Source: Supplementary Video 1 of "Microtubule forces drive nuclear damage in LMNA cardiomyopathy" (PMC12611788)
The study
The authors ask how mechanical forces from the cytoskeleton reach the nucleus in adult heart muscle cells, and how this depends on the nuclear lamina (lamin A/C), on the LINC complex that links cytoskeleton to nucleus, and on microtubules. They use isolated rat and mouse cardiomyocytes, mouse models and a computer model.

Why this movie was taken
It introduces the live imaging method, in a cell with no genetic change or drug perturbation mentioned. A living, isolated adult rat cardiomyocyte is electrically stimulated at 1 Hz. SiR-actin (magenta) labels the sarcomeres and Hoechst (cyan) labels DNA, so it shows the nucleus. Single panel, close-up on one nucleus and the surrounding sarcomeres, by confocal microscopy. The printed clock, apparently min:s, runs from 0 to 4.246 s, which over 195 frames is about 22 ms per frame. Scale bar 2 µm.

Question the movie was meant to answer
When the cell is stimulated, what happens to the sarcomeres near the nucleus and to the length and width of the nucleus, and how do the two compare in timing and extent?

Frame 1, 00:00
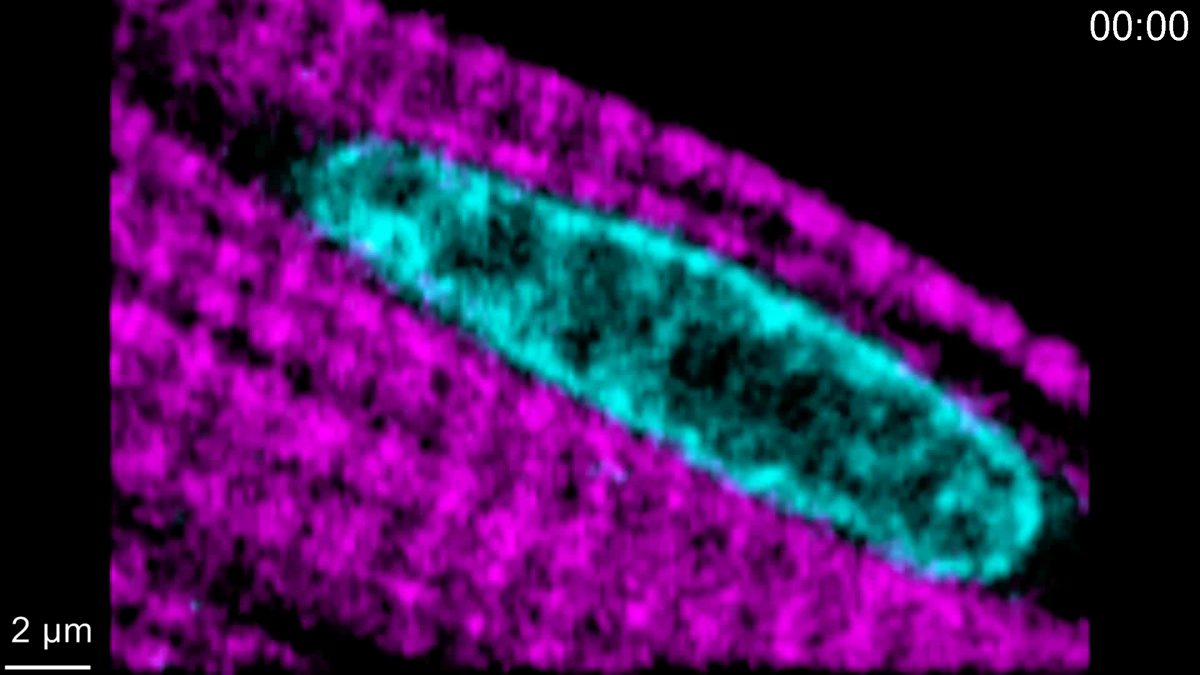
This adult rat cardiomyocyte converts each electrical stimulus into a calcium-triggered contraction. Normally, depolarization opens L-type calcium channels, the sarcoplasmic reticulum releases more calcium, and myosin pulls on actin until calcium is pumped back and the sarcomeres re-lengthen. The nucleus lies among the myofibrils. Other work shows it is tied to actin, microtubules and desmin through the LINC complex and stiffened by lamin A/C and chromatin, so each beat may compress it lengthwise, push it wider, or both. Pacing at 1 Hz will test how closely nuclear strain follows sarcomere strain, and whether the nucleus recovers as fast.

For now the cell is probably between beats, though one frame cannot prove it. The actin repeats along the outermost myofibril are roughly 1.6–1.8 µm apart, too rough a measure to separate rest from early shortening. The nucleus is elongated along the myofibrils, about 19 by 4 µm, with a smooth, unfolded outline. Hoechst-dense chromatin, presumably heterochromatin, lines its edge, and the darker interior patches are probably nucleoli or DNA-poor space. Myofibrils press close along both flanks, while the two poles border actin-poor cytoplasm, probably rich in organelles and microtubules. Direct sarcomere contact is therefore mainly lateral, and end-on force may need other links.

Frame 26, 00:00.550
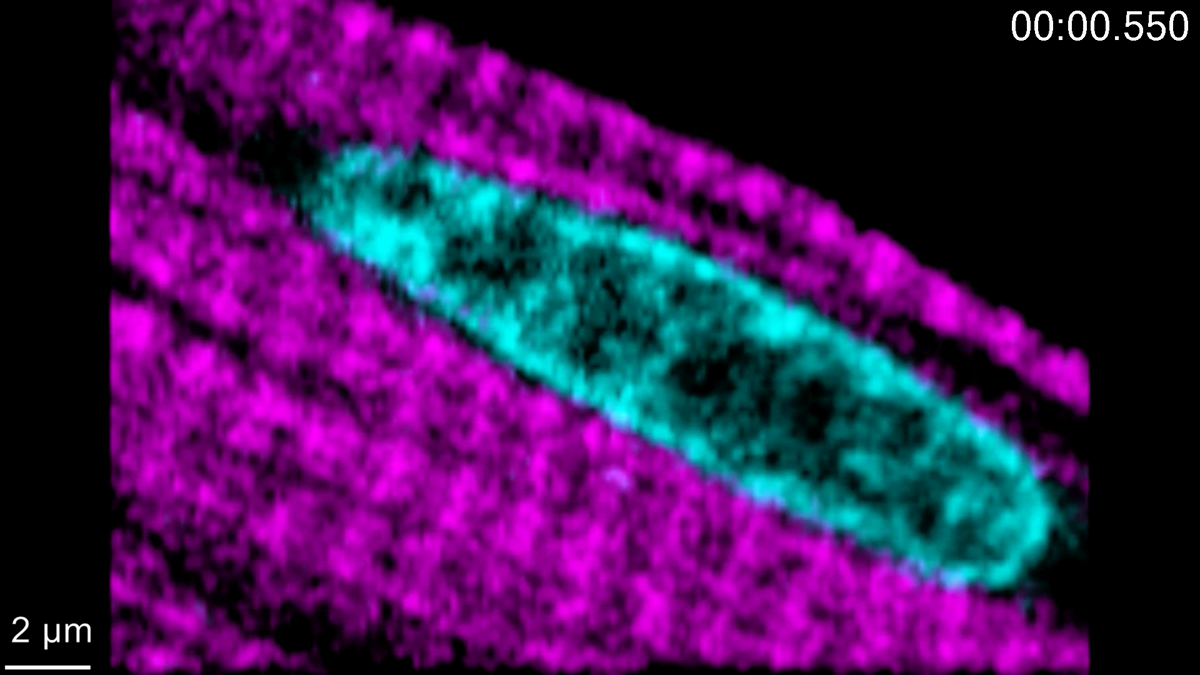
The cell stays in diastole for this half second: with cytosolic calcium presumably low, few myosin heads are pulling on actin, and no twitch appears. Actin repeats along the outermost myofibril remain about 1.7 µm apart, and the nucleus keeps its length and width within measurement error, which supports the earlier guess that the cell began between beats. At 1 Hz, a rat twitch usually takes only a few hundred milliseconds, so a pause this long is expected.

The nucleus and neighbouring myofibrils do creep together by roughly 0.1–0.2 µm along the cell axis. Because nucleus and actin shift the same way, this is mostly translation, probably slow settling or drift of the cell. The pole farther from the cell edge has perhaps moved slightly more, but too little to call compression or the first sign of a beat. The flickering chromatin texture is mostly imaging noise. This interval therefore supplies the resting baseline for the coming contraction.

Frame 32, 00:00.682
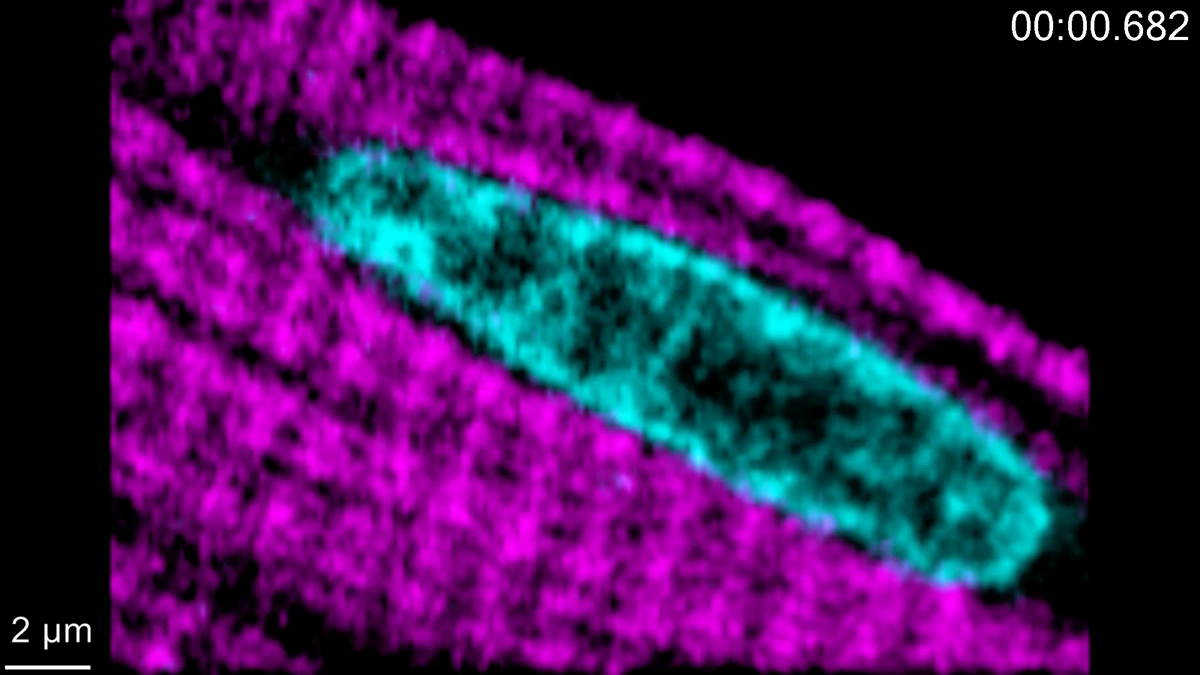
The cell is still in diastole: no myofibril shortens, and the nucleus keeps its length and width over these 0.13 s. The actin repeats along the outermost myofibril hold their spacing and position, and both nuclear poles stay put to within the flicker between frames. With calcium presumably low, troponin and tropomyosin keep most myosin heads off actin. Passive elements such as titin and microtubules, along with the lamina, probably set the resting shapes.

The earlier creep does not visibly continue, but at its average pace it would add only about 0.05 µm here, too little to detect. It may have been drift, or the slow tail of relaxation from a beat before the recording. The changing grain in the actin and Hoechst signals is noise, not sarcomere or chromatin rearrangement. The steady nucleus strengthens the resting baseline, and at 1 Hz the next contraction should begin before about 1 s on the clock.

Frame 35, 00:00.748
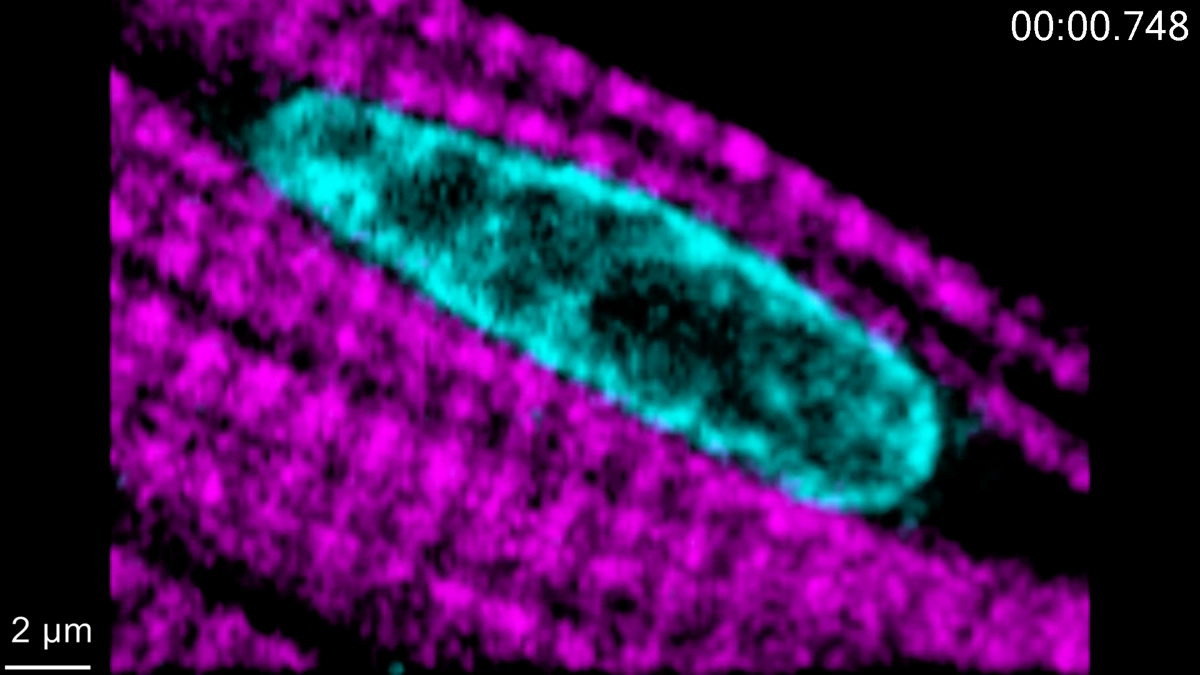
The cell has now begun its twitch, on schedule for 1 Hz pacing: calcium has presumably moved tropomyosin off the myosin-binding sites, so myosin heads pull the thin filaments inward. Along the outermost myofibril, the actin repeats close from about 1.7 to just over 1.5 µm, roughly 11%, while the cell slides along its axis and the nucleus and cell edge bulge about half a micrometre outward across it.

The nucleus shortens in the same 66 ms, from about 19 to 18 µm (6–7%), and widens by about 0.15 µm (3–4%), its fastest-moving pole becoming blunter. That pole travels about 3 µm against 1.7–1.8 µm for the other. More than half of the nuclear shortening appears in the first 22 ms, but the moving poles are scanned at different moments; allowing for that delay, only about a third occurs by then and the rest builds up steadily.

Nuclear compression thus shows no clear lag behind the sarcomeres but is smaller, as expected if LINC-coupled myofibrils and cytoplasm transmit strain while lamina and chromatin resist it. The widening fits near-conserved volume.

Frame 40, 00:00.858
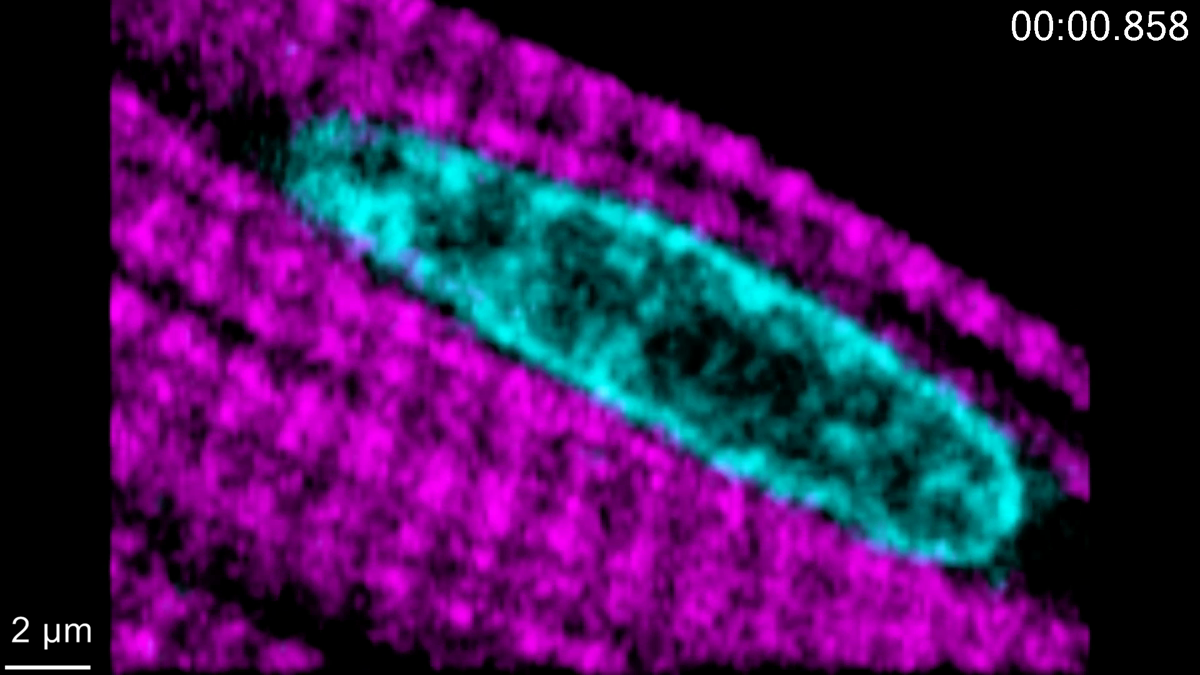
The cell passes the peak of its twitch and relaxes: calcium is presumably being pumped back by SERCA and exported by the sodium-calcium exchanger, so cross-bridges detach and titin, with microtubules, helps the sarcomeres re-lengthen. The myofibrils and nucleus slide slightly farther in the contraction direction until about 0.79 s, then reverse. By 0.858 s, actin repeats along the outermost myofibril are back near 1.7 µm.

The nucleus stays short, about 18 µm, through 0.792 s but goes on widening a little, so it is widest, about 0.2 µm or 4–5% above rest, when the cell stops moving. That pairing of 6–7% shortening with 4–5% widening fits near-conserved volume. The nucleus then re-lengthens to roughly 19 µm and narrows almost to rest by 0.858 s. One pole seems to start back a frame before the other, about as much as line scanning would produce.

Allowing for that scan delay, the nucleus is still 1–2% short at 0.858 s, in proportion to the distance the cell has yet to slide. With no clear lag behind the sarcomeres, it behaves largely elastically. Whether lamina and chromatin recoil or the lengthening myofibrils pull it out remains unresolved.

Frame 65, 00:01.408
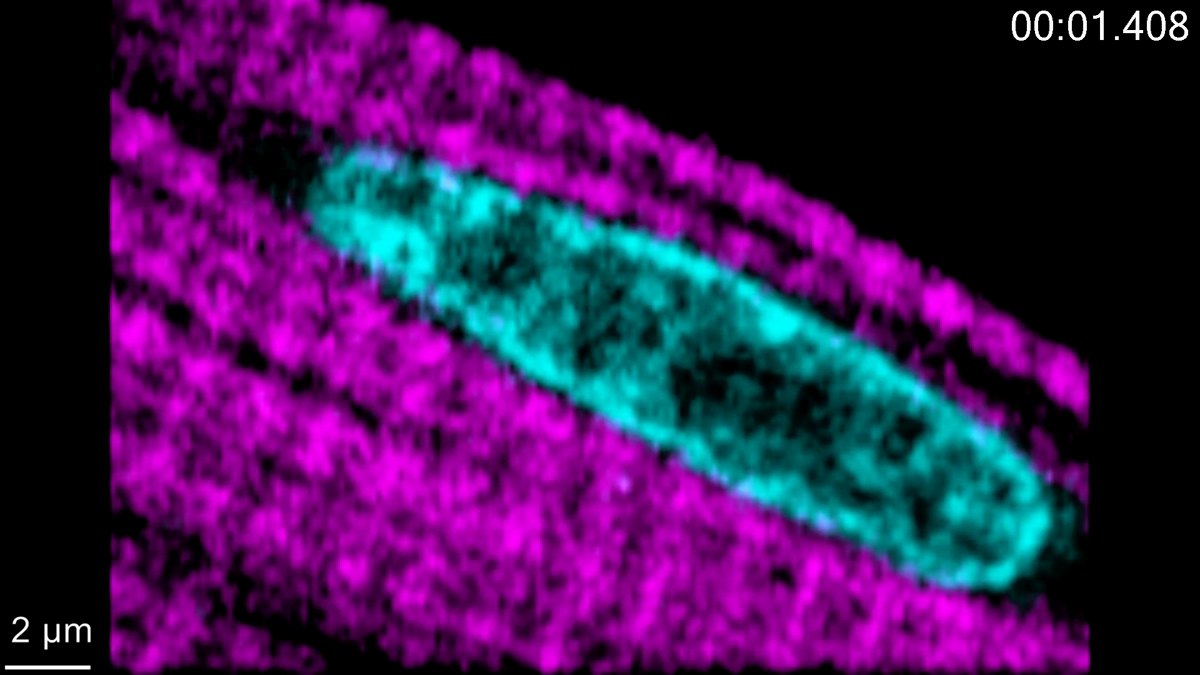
The cell finishes relaxing and settles into diastole: as the last cytosolic calcium is presumably removed, remaining cross-bridges detach and the myofibrils ease back to rest. Nucleus and neighbouring myofibrils slide together another 0.6–0.8 µm in the relaxation direction, mostly by about 1.03 s, then creep only slightly, and settle about 0.3–0.4 µm inward across the fibre axis. The slide probably sums tiny re-lengthenings of many sarcomeres outside this close-up, each too small to see, since local actin repeats stay near 1.7 µm. Slow, viscous recoil, to which microtubules may contribute, could explain the tail.

Both nuclear poles move by similar amounts, and the nucleus ends about 19 µm long and 4.2–4.3 µm wide, as before the beat. The last 1–2% of nuclear strain probably disappears with the first part of this slide, but the remaining tail would strain the nucleus by less than 1%, too little to tell whether it lags. The late creep resembles that in the first half second, supporting a post-beat tail over random drift. The chromatin pattern matches its resting layout, with no lasting deformation visible. At 1 Hz, the next twitch is due near 1.7 s.

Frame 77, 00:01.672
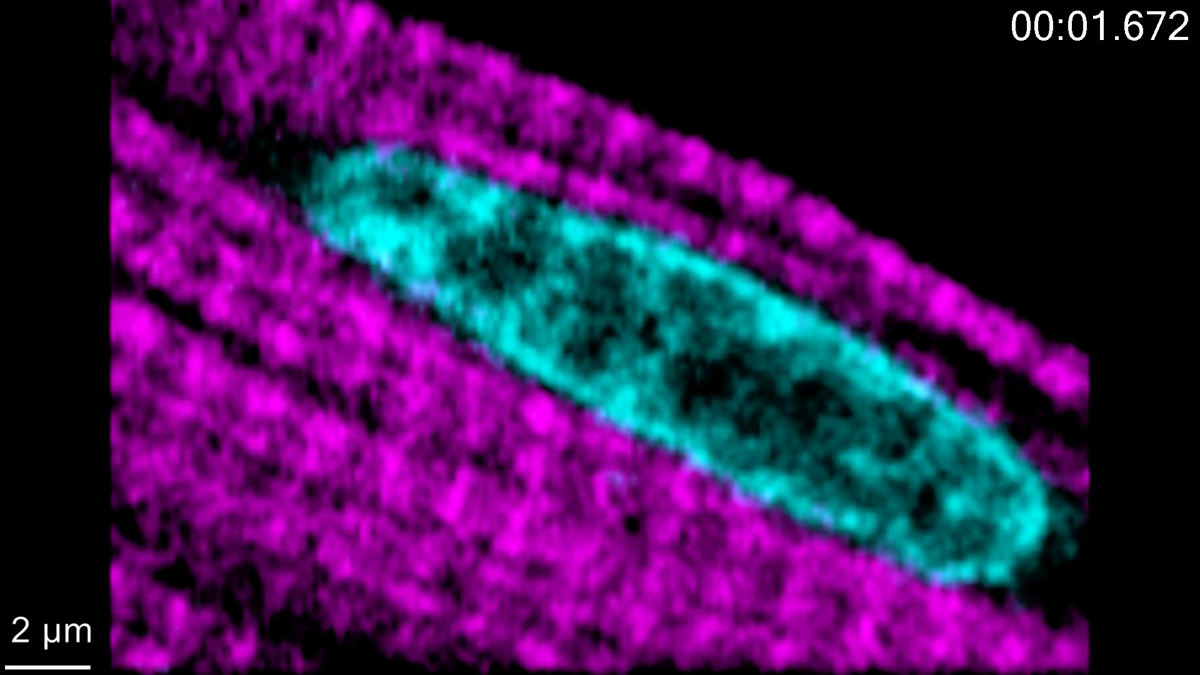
The cell rests in diastole for these 0.26 s: with cytosolic calcium presumably low, troponin and tropomyosin keep most myosin heads off actin, and no twitch has started. Actin repeats along the outermost myofibril stay near 1.7 µm, and the nucleus remains about 19 µm long and 4.2–4.3 µm wide. Both poles lie within about 0.15 µm of where they began, so any continued post-beat creep is now barely above the flicker between frames. The changing clarity of the gaps between myofibrils also comes and goes, and does not indicate sarcomere rearrangement.

The cell and nucleus therefore begin the next beat from nearly the same resting shape as before the first, with no residual nuclear compression visible. This supports largely elastic recovery, although small residual strains would be hidden. The first twitch began after 0.682 s, so a quiet cell at 1.672 s still fits 1 Hz pacing, and contraction should follow within a few frames.

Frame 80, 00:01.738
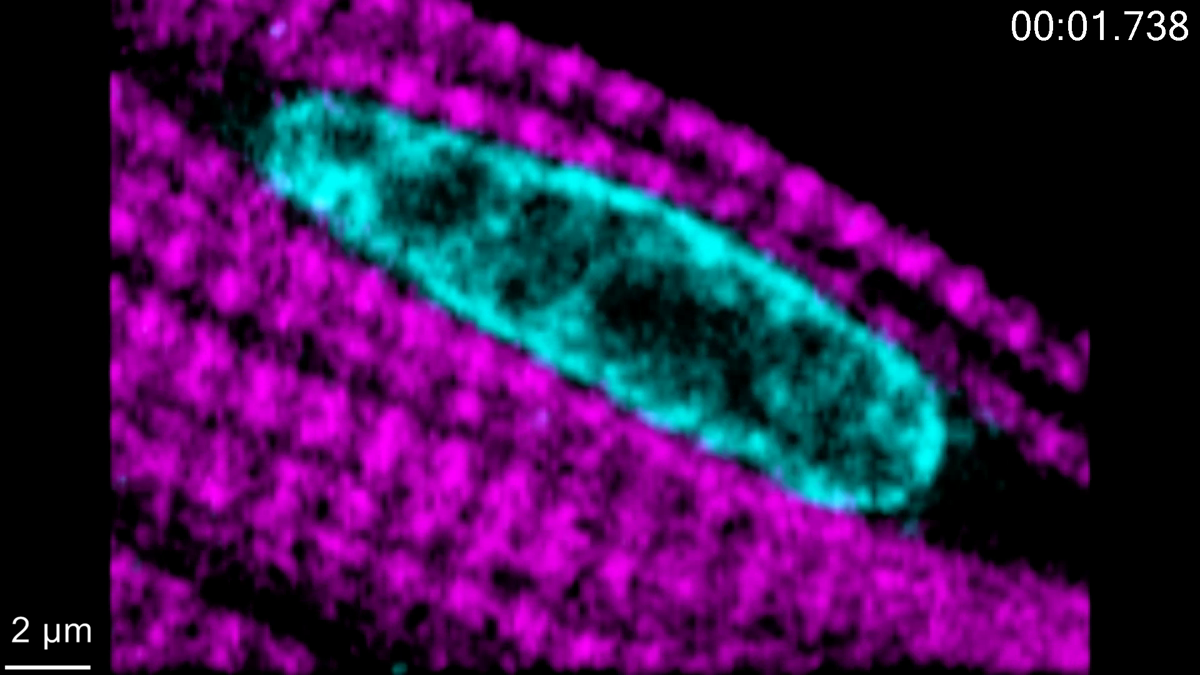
The cell fires its second twitch on schedule: it was at rest at 1.672 s and is already moving by 1.694 s, about 0.99 s after the first onset. Calcium has presumably freed myosin-binding sites again, and actin repeats along the outermost myofibril close from about 1.7 to just over 1.5 µm, roughly 11%.

The nucleus almost repeats its first compression, shortening from about 19 to 18 µm (some 7%) and widening about 0.1–0.15 µm, with the leading pole again blunted. That pole travels about 3 µm and the other 1.7 µm. About two-thirds of the shortening appears in the first 22 ms, but line scanning accounts for roughly half of that early step, so the compression really builds more evenly. Nucleus and cell edge again bulge about half a micrometre outward.

The two matching beats make drift an unlikely cause of the compression, and support stable, largely elastic coupling. Nuclear strain again starts with sarcomere shortening but reaches only about 60% of it, within rough error, probably because lamina and chromatin resist or the links and cytoplasm absorb part of the strain.

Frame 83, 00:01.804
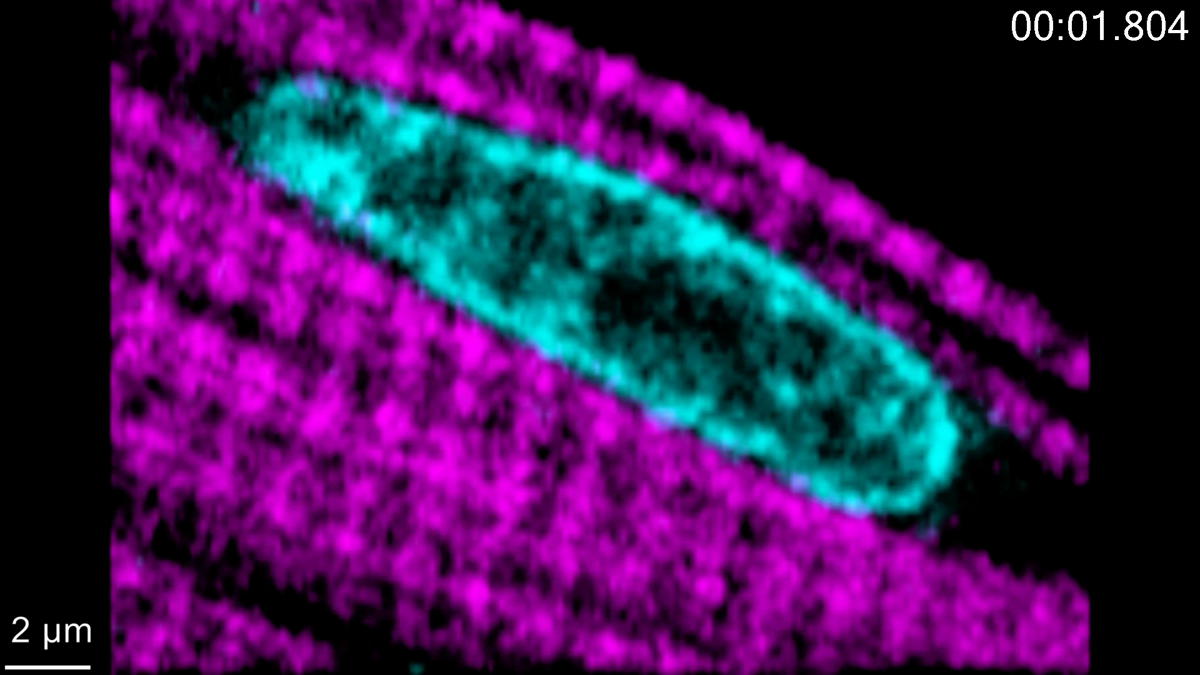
The cell passes peak contraction and begins relaxing from its second twitch. SERCA and the sodium-calcium exchanger are presumably lowering calcium, so cross-bridges detach faster than they form. First the twitch finishes: nucleus and flanking myofibrils slide roughly another 0.4–0.6 µm in the contraction direction, mostly by 1.760 s, then nearly stop by 1.782 s. By 1.804 s they have reversed, and actin repeats along the outermost myofibril have widened from about 1.5 to 1.6 µm, still short of rest.

The nucleus keeps widening as contraction ends, to about 0.2 µm (4–5%) above rest at 1.782 s, although its length had already reached its minimum of about 18 µm. In that nearly motionless frame it is some 6% short, so the paired strains again fit near-conserved volume. It then starts to re-lengthen. The pole that led compression seems to move back farther, about 0.7 µm against 0.2–0.3 µm, but line scanning explains most of that gap and much of the apparent re-lengthening.

Reversal comes as long after onset as in the first beat, and nuclear recovery again starts with sarcomere re-lengthening, without visible lag. This supports repeatable, tightly coupled strain, but still cannot distinguish nuclear recoil from being pulled out by the myofibrils.

